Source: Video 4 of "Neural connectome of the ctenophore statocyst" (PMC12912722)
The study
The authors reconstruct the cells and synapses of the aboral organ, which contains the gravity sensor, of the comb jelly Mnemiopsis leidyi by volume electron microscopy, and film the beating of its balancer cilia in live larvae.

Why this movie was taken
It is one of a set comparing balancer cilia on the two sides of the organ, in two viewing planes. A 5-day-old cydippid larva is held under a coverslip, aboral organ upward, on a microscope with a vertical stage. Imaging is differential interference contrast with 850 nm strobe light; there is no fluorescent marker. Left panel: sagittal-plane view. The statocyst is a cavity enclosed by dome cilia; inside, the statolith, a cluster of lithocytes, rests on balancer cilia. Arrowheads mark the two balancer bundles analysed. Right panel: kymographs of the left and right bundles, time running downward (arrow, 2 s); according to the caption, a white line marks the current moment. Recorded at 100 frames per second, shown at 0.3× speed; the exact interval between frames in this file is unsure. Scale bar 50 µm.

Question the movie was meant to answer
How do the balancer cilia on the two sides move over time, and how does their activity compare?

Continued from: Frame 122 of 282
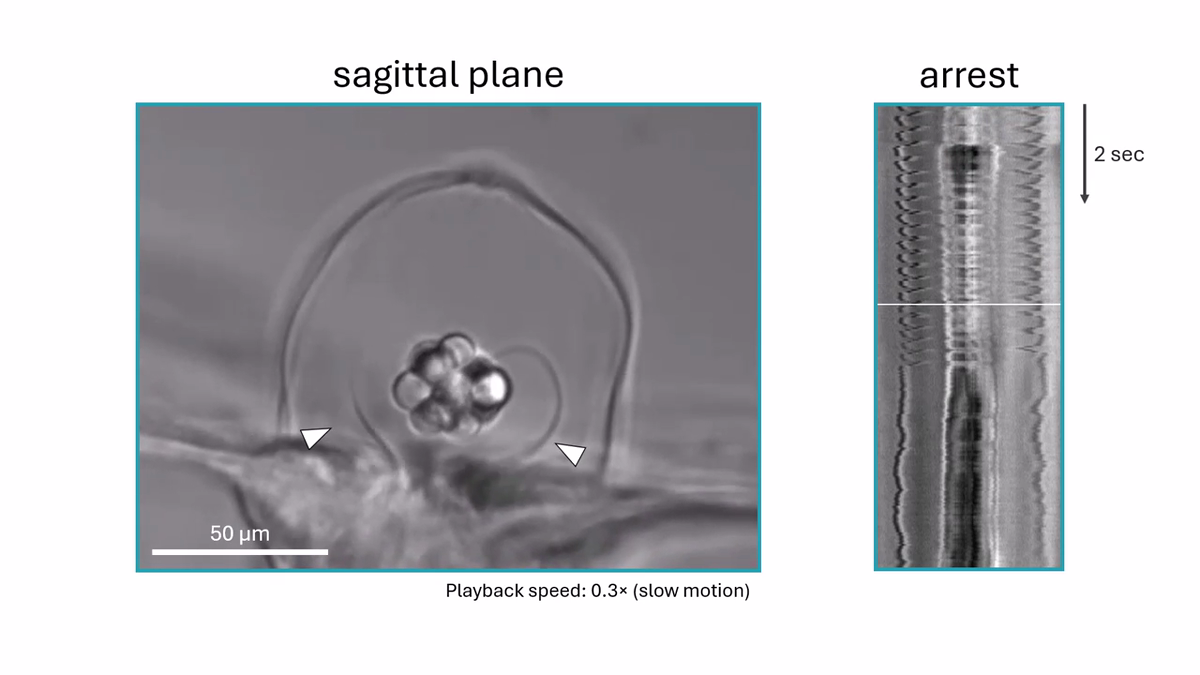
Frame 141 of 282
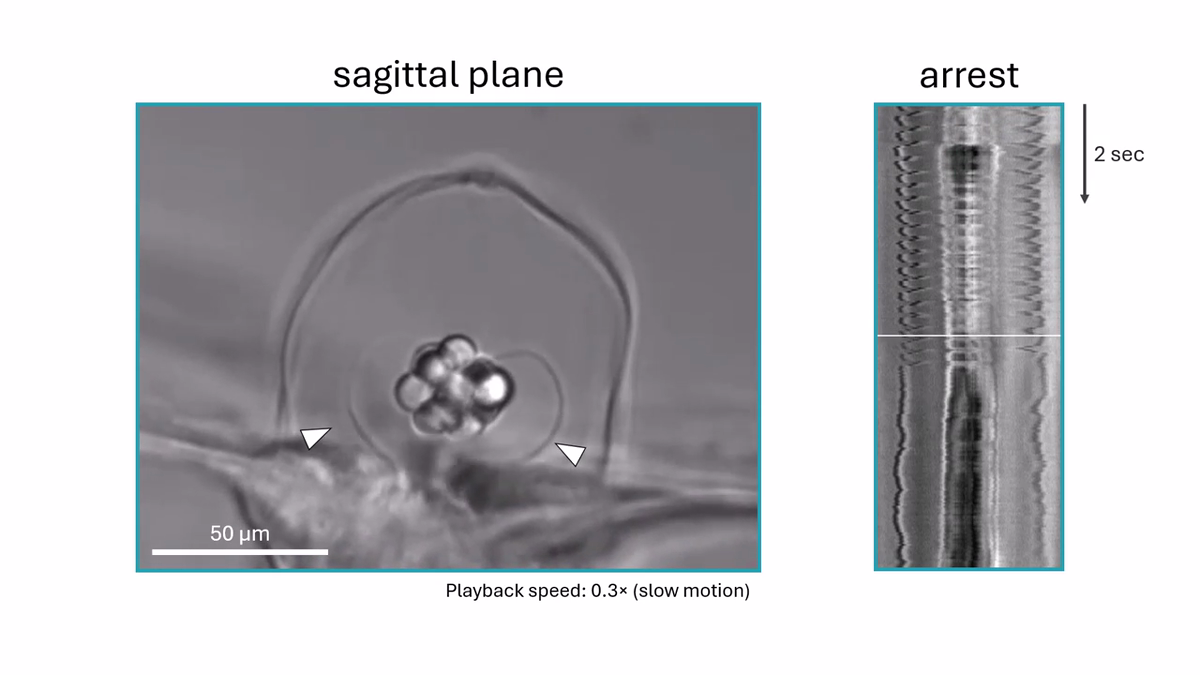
Both balancers are still beating, but the right is falling behind in rate. Over about 0.6 s the left finishes one stroke and makes two more, about 0.25 s apart. The right also makes two, but its cycle has lengthened to about 0.37 s. Because the right has dropped a beat relative to the left, the two sides meet again: the right strokes just before the left's first new stroke and just after its second. This passing alignment reflects drifting phase and is not a restored lag.

Each right stroke is still quick, lasting about 0.1 s and carrying the lower shaft 2.5–5 µm inward, so the rest between strokes has lengthened while the stroke has not slowed. Whatever is slowing that side probably delays the start of each new stroke.

The statolith and the dome keep changing in appearance. The lithocyte outlines sharpen and darken and the cap of the dome becomes more angular, so the organ is probably tilting or deforming through the focal plane. The lithocytes keep their neighbours and shift less than a micrometre, but a changed load cannot be ruled out.

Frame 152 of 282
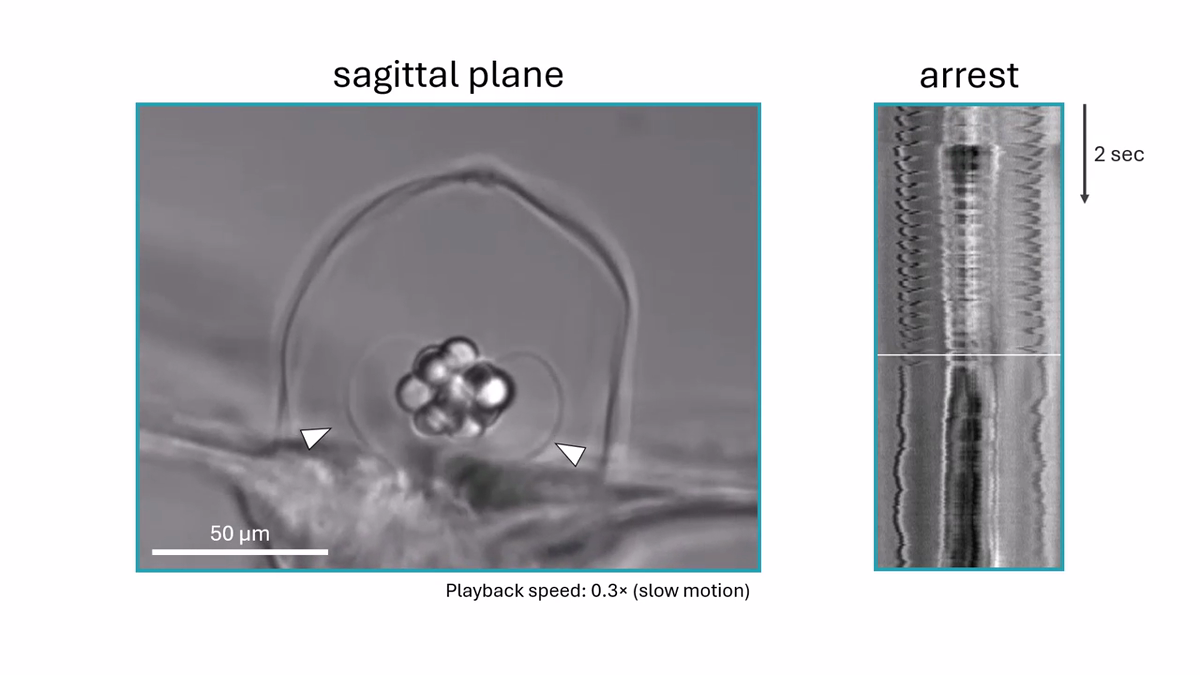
The left balancer keeps its fast rhythm, with two strokes about 0.24 s apart, while the right makes only one, again about 0.37 s after its previous stroke. The right's stroke is still quick and full, carrying the lower shaft several micrometres inward for about 0.1 s and then springing out to its most outward position so far. The right side is therefore slowing by waiting longer between strokes, while each bend is completed at normal speed. The left shows no such slowing.

The right stroke overlaps the left's second one, and the lithocytes rise by about 1.4 µm while both are inward, then drop back within one frame as they relax. That is the clearest sign here that the balancers push up on their load.

Both bundles end bowed outward, the posture held between strokes. The lithocyte cluster and dome now look most unlike the earlier frames, with sharper lithocyte outlines and an angular cap. A small tilt or deformation of the organ therefore accompanies the slowing on the right, and could alter the load or simply occur alongside it.

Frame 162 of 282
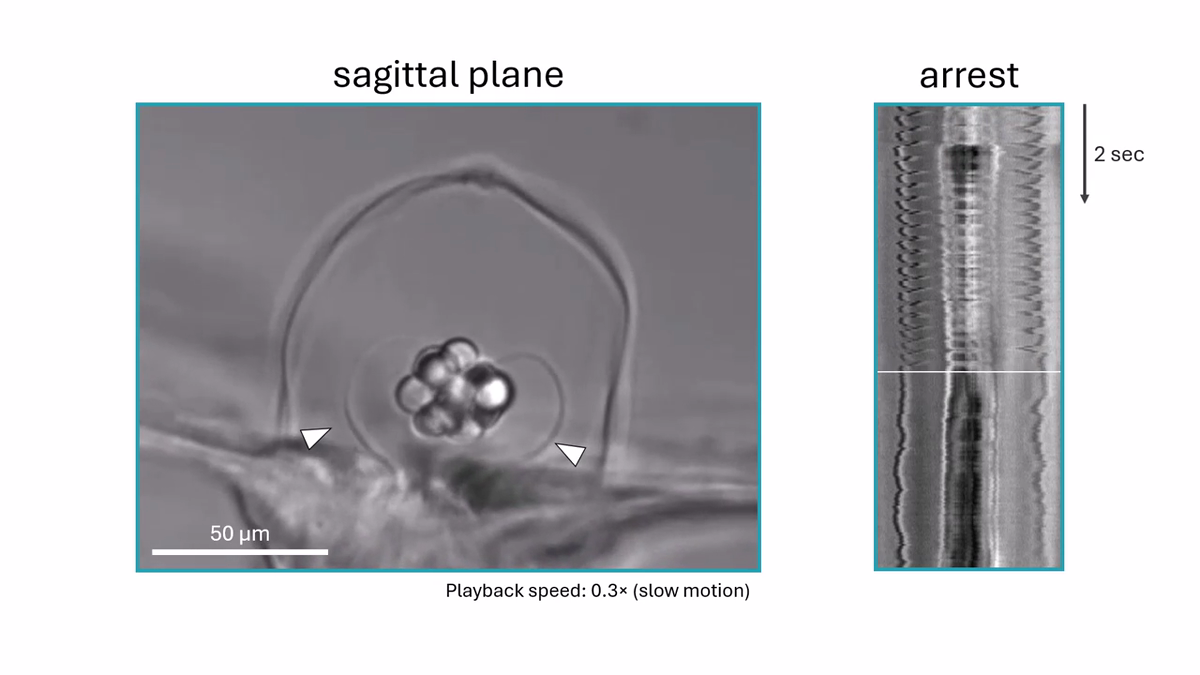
The balancers enter arrest, and the left makes the last stroke. About 0.1 s into this interval of roughly 0.3 s, the left lower shaft swings about 7 µm toward the lithocytes, is back outward within about 0.1 s and then stays there. It came only about 0.2 s after the left's previous stroke, so the left shows no slowing before it stops. Through all of this the right bundle remains bowed outward, and even at its lengthened rhythm a new stroke was due by the end. The two last strokes are about 0.25 s apart, roughly one beat cycle.

The left's final stroke was quick and full-sized. Dynein bending probably still works, while something blocks the start of the next stroke. A shared inhibitory signal, perhaps from the nerve net, could reach both sides, acting on the right first or catching each at its next rest phase, but the movie does not show it.

The lithocytes lift about half a micrometre with the left's stroke and settle again while the right keeps still, so the left's last stroke does not visibly drag the other side along.

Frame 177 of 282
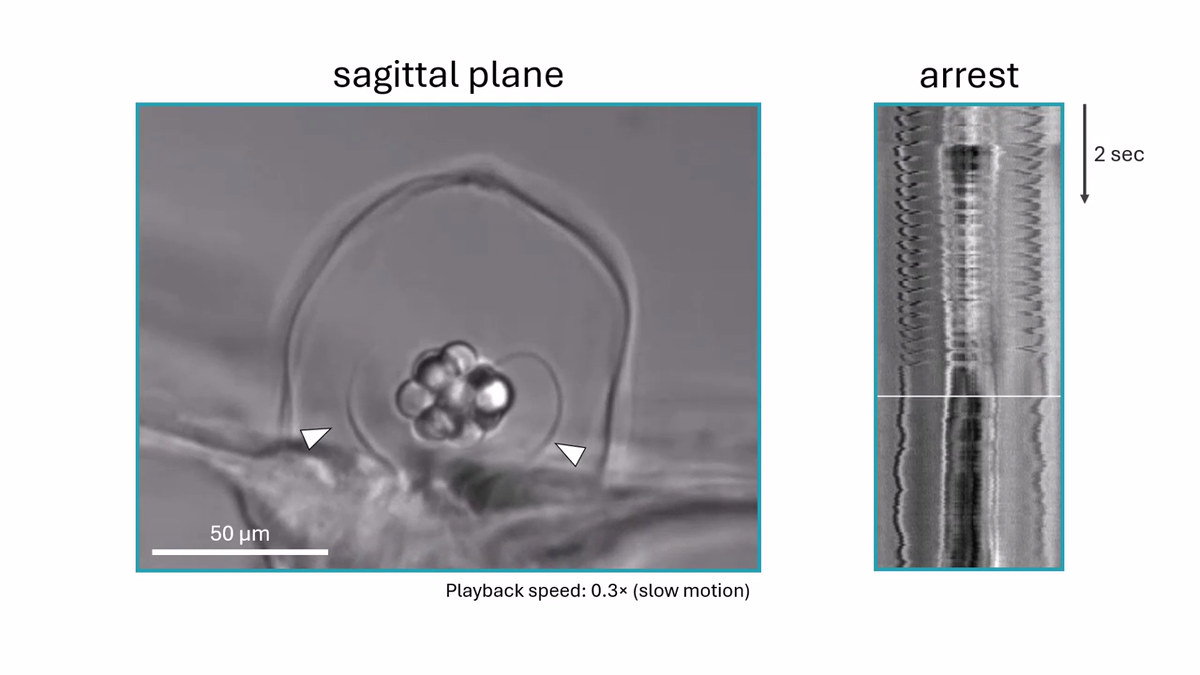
Both balancers now hold their arrest. For about 0.5 s, long enough for roughly two beats at the earlier rhythm, neither bundle makes an inward stroke. Both stay bowed outward in the posture held between beats. The left shaft holds nearly still, but its distal part fades beside the lithocytes, probably by leaving the focal plane. The right bundle is still until the last few frames, when its lower shaft begins to ease inward by about a micrometre, far more slowly than a stroke.

The bundles keep their curved shape and go on supporting the statolith without cycling, so arrest is not a collapse. Dynein activity is probably held in one state, perhaps by a change in ciliary calcium or membrane potential under nerve-net control, though neither is measured here.

The lithocytes settle by almost a micrometre toward the floor and lose the small jumps that went with each stroke, as expected if strokes had been lifting them. Part of the descent may instead be organ movement, because the top of the dome comes down by a similar amount while the floor stays still, and the cluster and dome begin to regain their earlier appearance.

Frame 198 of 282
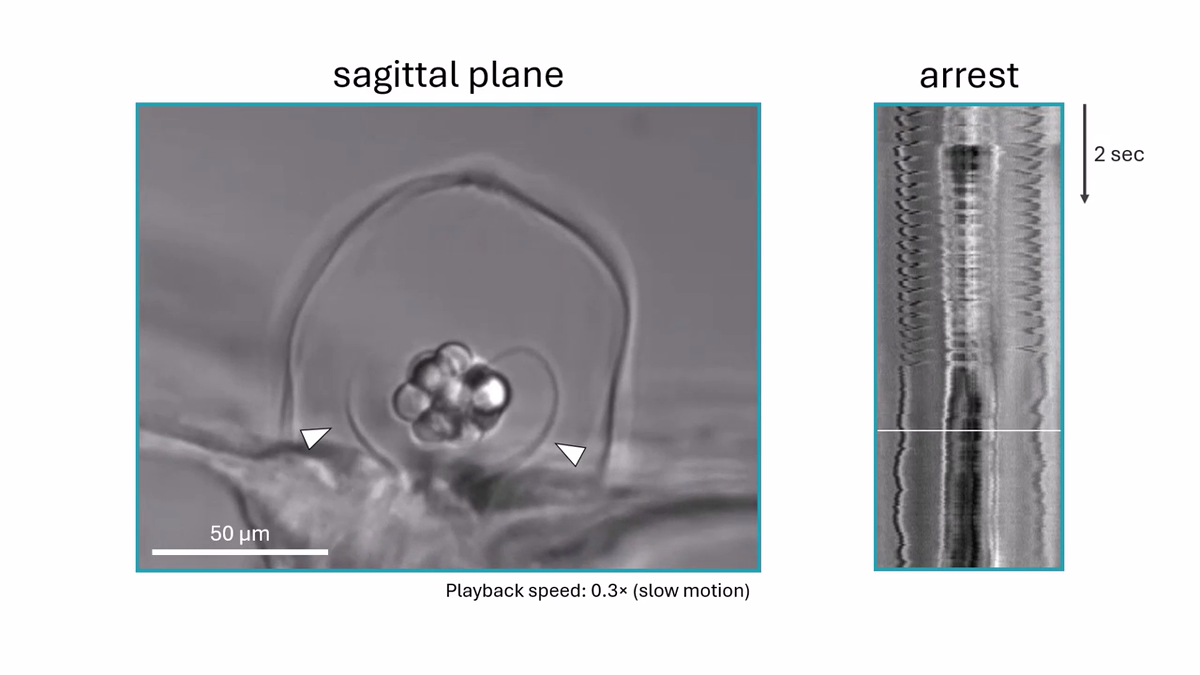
Both balancers remain arrested. For about 0.7 s, time for nearly three beats at the left's earlier rhythm, neither bundle makes a stroke. The left shaft keeps its outward bow. The right lower shaft is not rigid: it eases about 2 µm further inward early in this interval, drifts partly back, and then moves inward again. Where a stroke jumped inward within a frame or two, this movement takes 0.2 s or more, and the lithocytes follow by less than a micrometre toward the left side.

More of the right bundle's lower shaft becomes traceable as it leans inward, and the floor tissue beneath it appears to change shape. A small epithelial or muscular deformation may therefore tilt that balancer's base. Slow, weak bending of the cilia themselves is also possible, because the shaft moves more than the tissue does.

The lithocytes do not rearrange, and the small displacement restarts neither side. The arrest thus tolerates slight mechanical disturbance, as expected if an inhibitory state is maintained, but whether nerve-net input sustains it cannot be seen here.

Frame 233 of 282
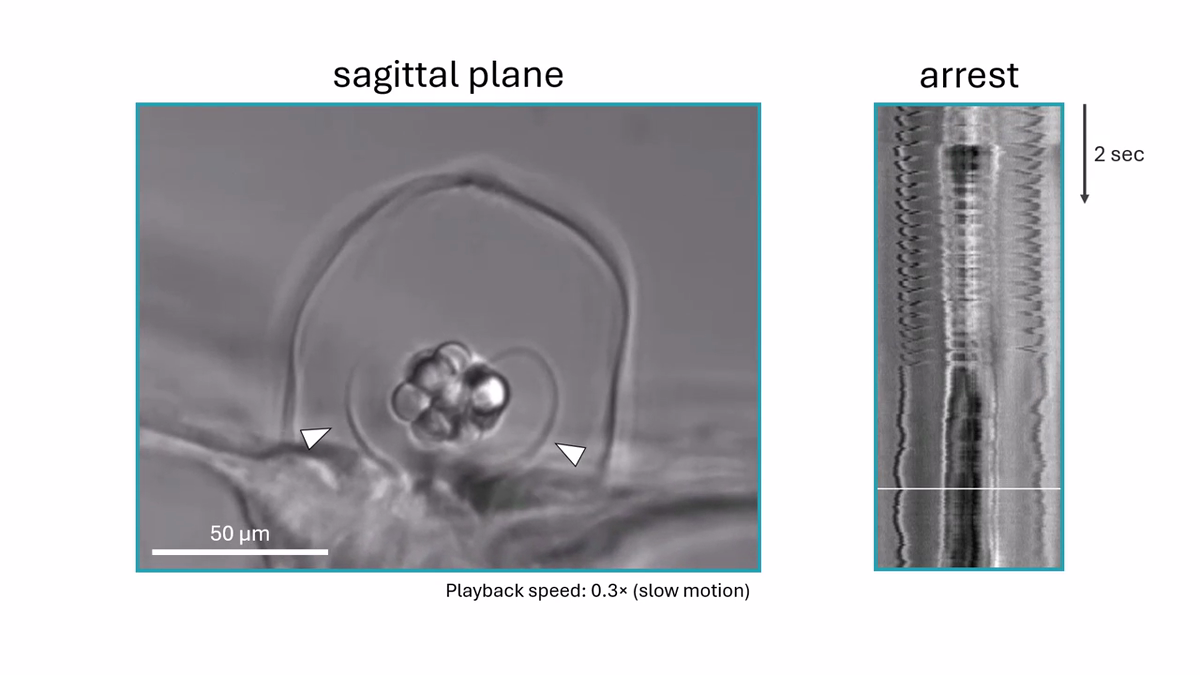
Both balancers stay arrested for another 1.1 s or so, time for four or five beats at the earlier rhythm, bringing the shared pause to roughly 2.5 s. Neither bundle makes a quick inward stroke, and both keep the outward-bowed posture while supporting the statolith. Such a long hold on both sides makes a chance pause in two independent oscillators less likely and fits a sustained shared inhibition, though its source is not visible.

Arrested cilia are not perfectly rigid. The left shaft slowly bows outward by about 2.5 µm and returns over this second or so, and the right drifts by about 2 µm outward and back, without the sharp teeth of beating. The two slow movements do not mirror each other, and the lithocyte cluster moves by less than a micrometre. The bundles can therefore flex independently without shifting their load. Small tissue movements tilting the bases or weak ciliary bending could both cause this, and neither amounts to a restarted beat.

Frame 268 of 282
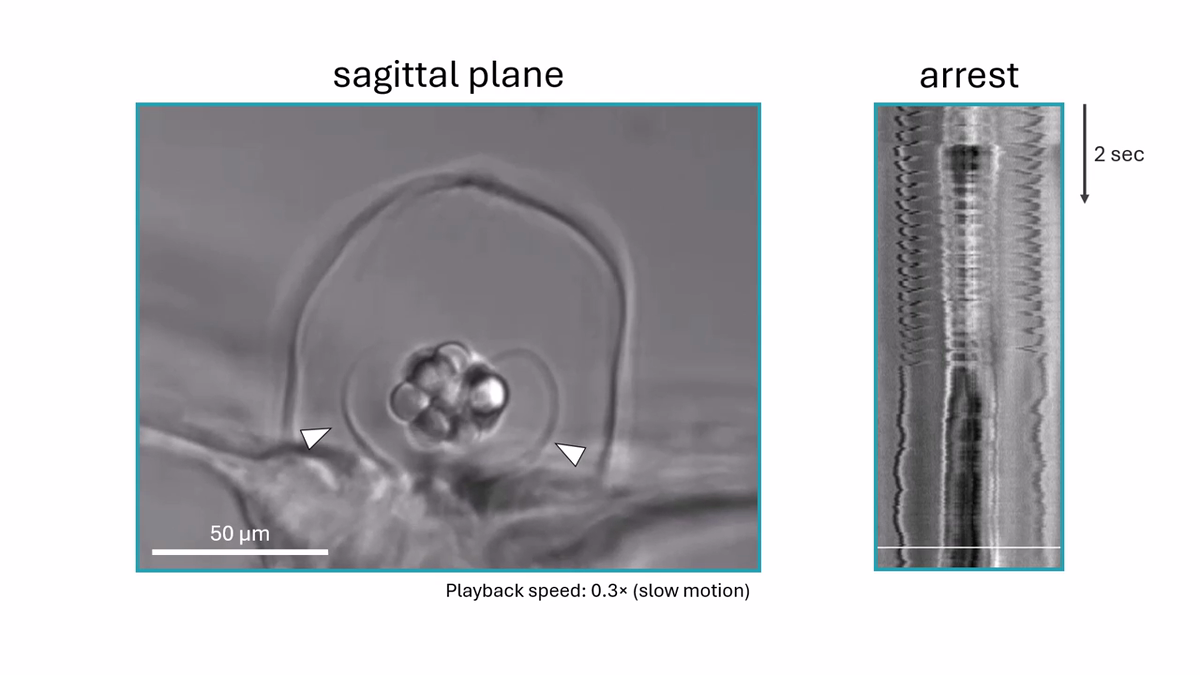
Both balancers stay arrested for about another 1.2 s, so the shared pause now lasts roughly 3.7 s, against a beat cycle of about a quarter second. Neither bundle makes an inward stroke.

The left bundle slowly bows outward by about 2 µm, holds there, and drifts back to near where it began, over roughly a second. Its distal part can again be followed arching toward the lithocytes. The right arch changes by a micrometre or less, and the lithocytes shift less than a micrometre without rearranging. This unequal, slow drift is probably passive tilting or relaxation of each bundle, or weak bending, in contrast to the nearly matched stop.

The lithocyte cluster now looks much as it did during beating, yet the cilia remain stopped. If the change in the organ's appearance before the stop marked a mechanical trigger, undoing it has not released the arrest. That favours a maintained inhibitory input, possibly from the nerve net, though its source is not visible and a mechanical trigger outside this plane remains possible.

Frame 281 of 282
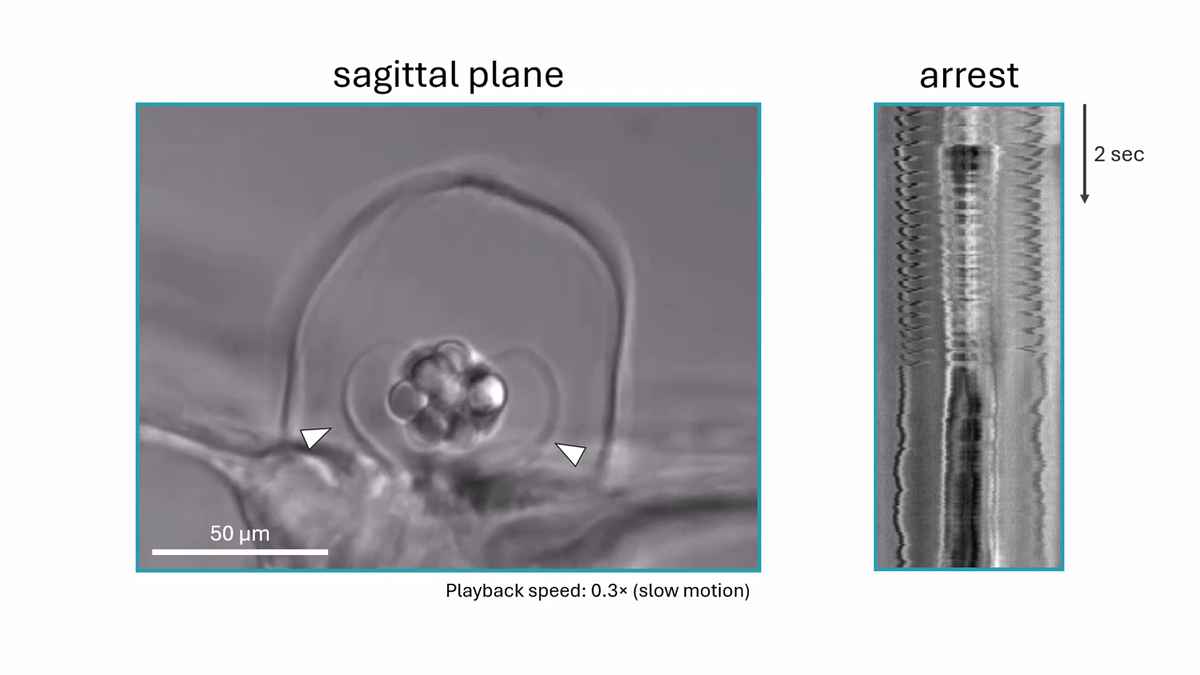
Both balancers remain arrested to the end of the recording, which brings the shared pause to about 4 s. Neither bundle makes an inward stroke in this last 0.4 s, although the earlier rhythm would have fitted one or two. The left shaft eases inward by about 1.5 µm and back, too slowly for a beat, and both keep their outward-bowed arches beside the statolith. The lithocytes drift by less than a micrometre without rearranging. The ciliary machinery is thus still being held at the rest phase, with no sign of recovery on either side.

Over the whole movie, the two sides share their state more tightly than their strokes. They begin nearly in step, but the left speeds up slightly to about four beats per second while the right falls behind and slows to fewer than three, so the left makes twenty strokes and the right seventeen. They then stop within about one beat of each other and stay stopped together. That pattern fits a common inhibitory input, probably from the nerve net, acting on separate dynein-driven oscillators, with the right affected sooner. Mechanical coupling through the statolith remains possible, and the two balancers not analysed here could behave differently.

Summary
The comb jelly senses gravity by resting its statolith, a lithocyte cluster, on motile balancer cilia. In ctenophores generally, their beating paces the comb rows. Here both analysed balancers beat from the start until about 5 s on the kymograph's scale. Each stroke was a quick inward swing, several micrometres at the lower shaft and much less near the top of the arch, followed by a return and a rest bowed outward. For the first 2.5 s the sides stroked within about a frame of each other. They then drifted apart: the left sped up slightly, from about 3.3 to 4.2 beats per second, while the right fell to about 2.7, giving twenty left strokes and seventeen right. The right made its last stroke near 5.0 s and the left near 5.2 s. Each stroke lifted the lithocytes by about half a micrometre. Both bundles then held an outward posture for about 4 s, flexing slowly by 2–3 µm. Dynein cycling was therefore probably blocked between strokes, perhaps through membrane potential or calcium.

The time scale is uncertain. The kymograph's arrow gives about 0.03 s per frame, but 100 frames per second shown at 0.3× suggests 0.01 s. In that case the left beat at about 11–14 per second and the recorded pause lasted about 1.2 s. Comparisons between the sides are unaffected.

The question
The movie answers this clearly for two bundles in one episode. Both sides were active together, at first in step (frames 1–73) and then with a growing delay on the right (80–117) that cost it three beats. They stopped within about one beat of each other (148 and 155) and stayed stopped to the end. Activity state is shared more tightly than stroke timing.

The cause is answered only partly. A common inhibitory signal, probably from the nerve net, fits well, but no neural activity was recorded. From about frame 117 the statolith and dome also changed appearance, most strongly around the stop, so tilt, deformation or a changed load cannot be excluded. Companion recordings help. In the sagittal re-beat clip the left makes one stroke alone, then both sides start together. In the tentacular arrest clip the kymograph shows the two sides stopping far apart in time. Shared stopping may thus depend on which balancers are compared.

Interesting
1. The right slowed before stopping by resting longer between strokes that stayed quick, while the left did not slow. Inhibition may gate the start of each stroke rather than weaken dynein, and may act on one side first. I am confident of the timing, less of the mechanism. Calcium imaging across many arrests could test it.

2. The strokes lift the load: lithocytes rise with strokes while floor and dome do not, and this stops in arrest. Confidence is high for the movement. Separately, the whole organ jerked by about a micrometre near frame 26 and the statolith sank about 2 µm, yet beating continued, so a small displacement alone need not stop the cilia. Nudging the statolith while imaging in three dimensions would test what does.

3. The organ's appearance changed slowly for about a second before the arrest and reversed during it, while the cilia stayed stopped. Muscle contraction, tilt or focus could explain this, and it may be a trigger, a companion response or unrelated. Confidence in any link is low. Tracking tissue landmarks across many arrests, with and without muscle relaxants, could separate these.

